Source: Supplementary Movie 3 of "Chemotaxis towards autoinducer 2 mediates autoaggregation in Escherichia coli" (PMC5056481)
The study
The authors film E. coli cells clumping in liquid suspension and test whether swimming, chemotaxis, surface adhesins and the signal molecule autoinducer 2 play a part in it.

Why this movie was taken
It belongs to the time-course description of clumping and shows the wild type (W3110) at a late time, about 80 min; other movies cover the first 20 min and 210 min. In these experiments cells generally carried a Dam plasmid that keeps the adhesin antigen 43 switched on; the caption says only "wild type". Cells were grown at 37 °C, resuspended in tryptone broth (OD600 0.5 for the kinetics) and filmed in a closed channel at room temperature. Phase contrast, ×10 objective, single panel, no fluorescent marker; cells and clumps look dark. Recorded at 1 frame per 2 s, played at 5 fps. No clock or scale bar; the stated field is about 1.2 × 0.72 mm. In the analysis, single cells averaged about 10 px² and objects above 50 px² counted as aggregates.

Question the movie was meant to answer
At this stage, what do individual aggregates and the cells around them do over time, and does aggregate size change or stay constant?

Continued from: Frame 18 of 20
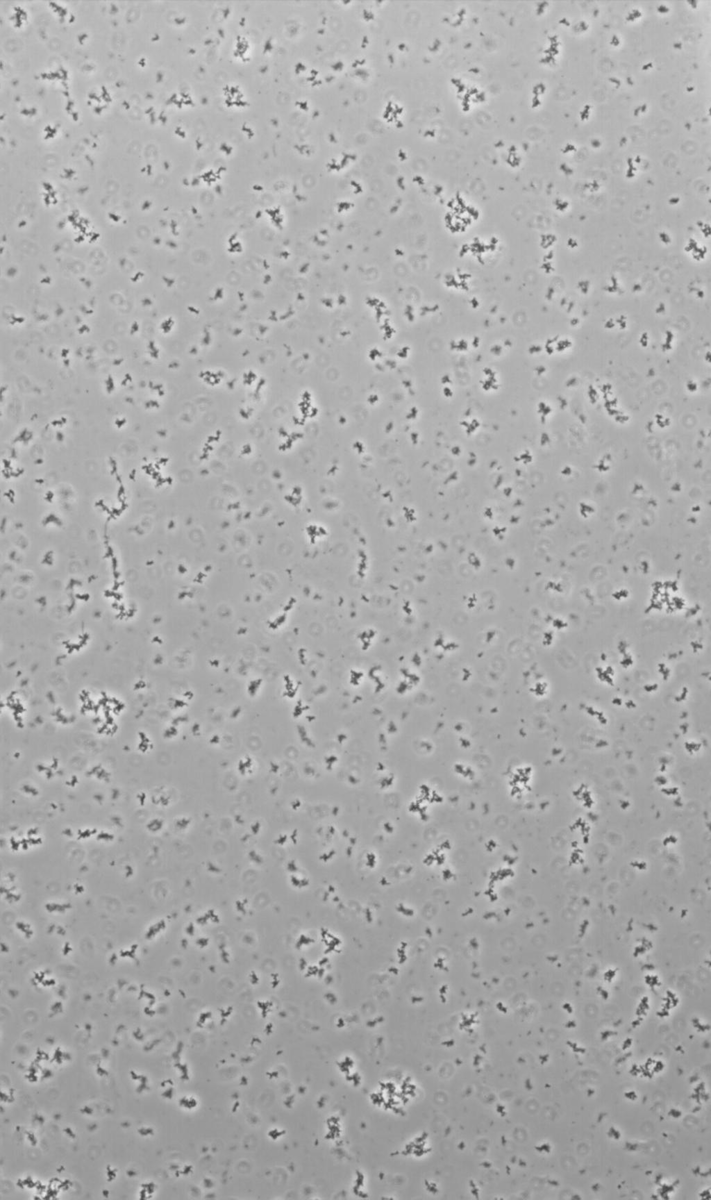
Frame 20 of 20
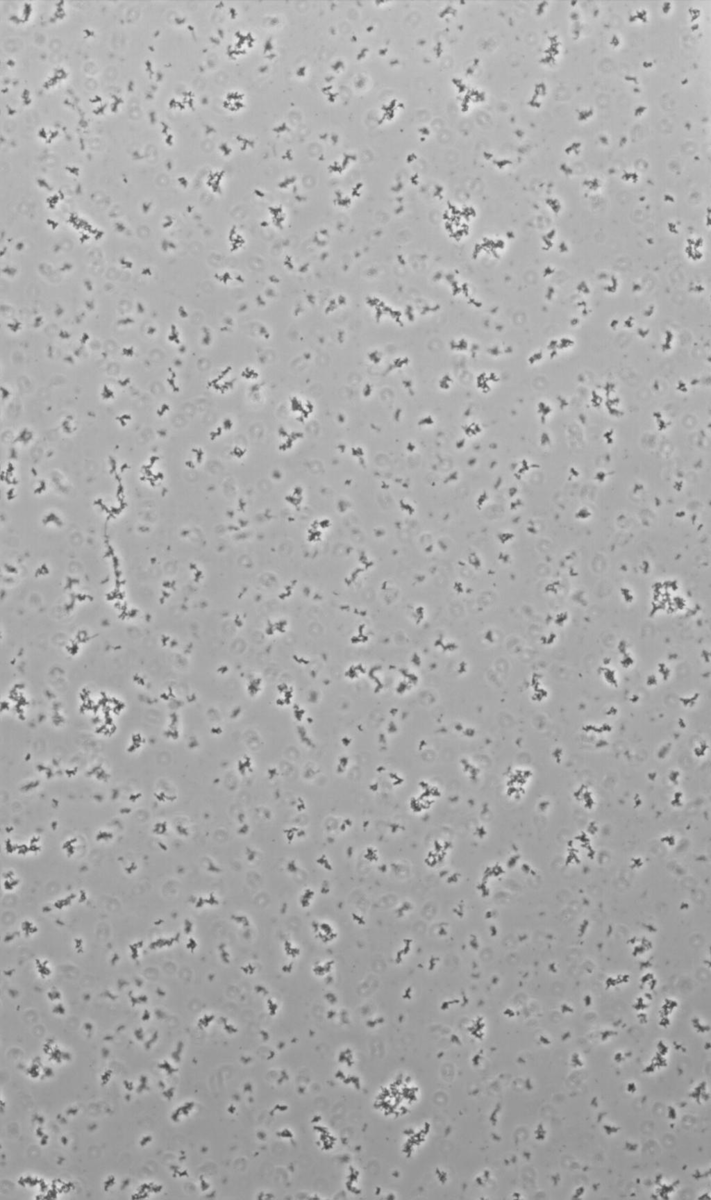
The aggregates are still breaking and meeting, and one fragment now passes from one aggregate toward another. Right of lower centre, the half that came off the formerly ring-like aggregate moves down until it lies within several micrometres of the branched cluster below, which stays put; this is exchange of a whole multicellular piece, though binding is not shown. In the upper middle, the two halves of the diagonal aggregate move clearly apart, to roughly 15 µm, and the upper half turns independently, so the waist has broken.

At lower centre, the two arms of the former V also lie farther apart after 4 s, supporting my reading that their hinge failed. In the lower left, a horizontal chain splits within 2 s and its halves keep separating, while nearby a rod-like piece turns and lines up almost end to end with a small neighbour, a contact too recent to call binding. The column beside the large lower-centre aggregate again shows two pieces, so it is probably a flexible link or a pair that keeps re-meeting.

The branched piece in the upper right stays beside the compact aggregate, and the strand persists. Over 38 s the number of aggregates and their typical size show no clear trend, so the population looks steady through exchange of parts, probably adhesion opposed by forces from swimming cells. Slow growth remains possible, and testing the roles of antigen 43, motility and autoinducer 2 needs mutants.

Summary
Wild-type *E. coli* at about 80 min exist mostly as small clusters, with a few large, open aggregates up to about 40 µm across and few free cells: specks of single-cell size make up only 6–7% of the dark area. From other work, antigen 43 bonds touching cells in a Velcro-like way (PMC6668479), and attraction to secreted autoinducer 2 enhances clumping (PMC8632791). Swimming probably brings cells together and also strains the bonds. By 10 s medium clusters have turned, met and apparently split, too fast for thermal motion and with little shared direction. On the right, an open aggregate curls toward a compact neighbour that stays put, closing most of the gap by 22 s; the two look like one mass at 30 s and still lie together at 38 s. In the upper middle, a thin-waisted aggregate holds until 26 s, shows a gap at 28 s, and its halves are about 15 µm apart at 38 s. A comb-like assembly in the upper right forms by 22 s and has split by 24–26 s; its branched piece then stays beside the large compact aggregate. Another right-hand aggregate splits at about 32 s, and its lower half drifts to the cluster below.

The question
Largely answered for the population. Counting dark objects in every frame gives about 1,200 per frame, of which 314–336 exceed about 50 µm², and neither that number nor the area-weighted mean size (67–75 µm²) shows a clear trend over 38 s. Individual aggregates are not constant: they flex, turn, split, meet and sometimes consolidate, so steadiness comes from exchange of parts. The other recordings, counted the same way, give context. Area-weighted size in the wild type rises from about 10 to 63 µm² in the first 20 min, so 80 min looks like a plateau, and it is about 18–24 µm² at 210 min, when half the dark area is single-cell-sized. These are separate recordings that may differ in density and focus, and 38 s could hide slow growth. Many single joins and splits may be rotation or overlap in depth, and 2 s sampling is too coarse to follow single cells swimming toward, entering or leaving aggregates.

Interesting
1. The right-hand aggregate becomes more compact and comes against its neighbour, yet the pair's total dark area does not rise. Its cells may have folded into more contacts, strengthening adhesion. I am confident of the shape change, less sure that the neighbour bonded. Faster confocal imaging of fluorescent cells could separate folding, joining and overlap.

2. About a fifth of clusters, including the long strand, the large left-hand aggregate and an S-shaped cluster in mid-field, remain in place for all 38 s while neighbours are displaced. They are probably attached to the channel surface, which could shelter them from breakage and bias size measurements. Attachment did not save the thin-waisted aggregate, whose fixed lower half kept its place while the upper half broke away. Focusing through the channel, gentle flow and passivated walls would test this.

3. Several narrow junctions bend or stretch before separating, as in the thin waist (26–28 s), the right-hand aggregate (30–32 s) and the lower-centre V (about 32–34 s). Contact number may set how long a junction lasts. This is tentative. Comparing junction lifetimes at different widths, in motile cells and in cells with paralysed flagella mixed to form aggregates first, would test whether swimming forces break weak contacts.

4. In the recording of cells lacking CheY, which cannot perform chemotaxis, area-weighted size is only about 30 µm² at 20 min, half the wild-type value. This fits chemotaxis speeding clumping, but that field also began with far fewer visible cells. Matched densities, and mutants lacking autoinducer 2, would separate the two.

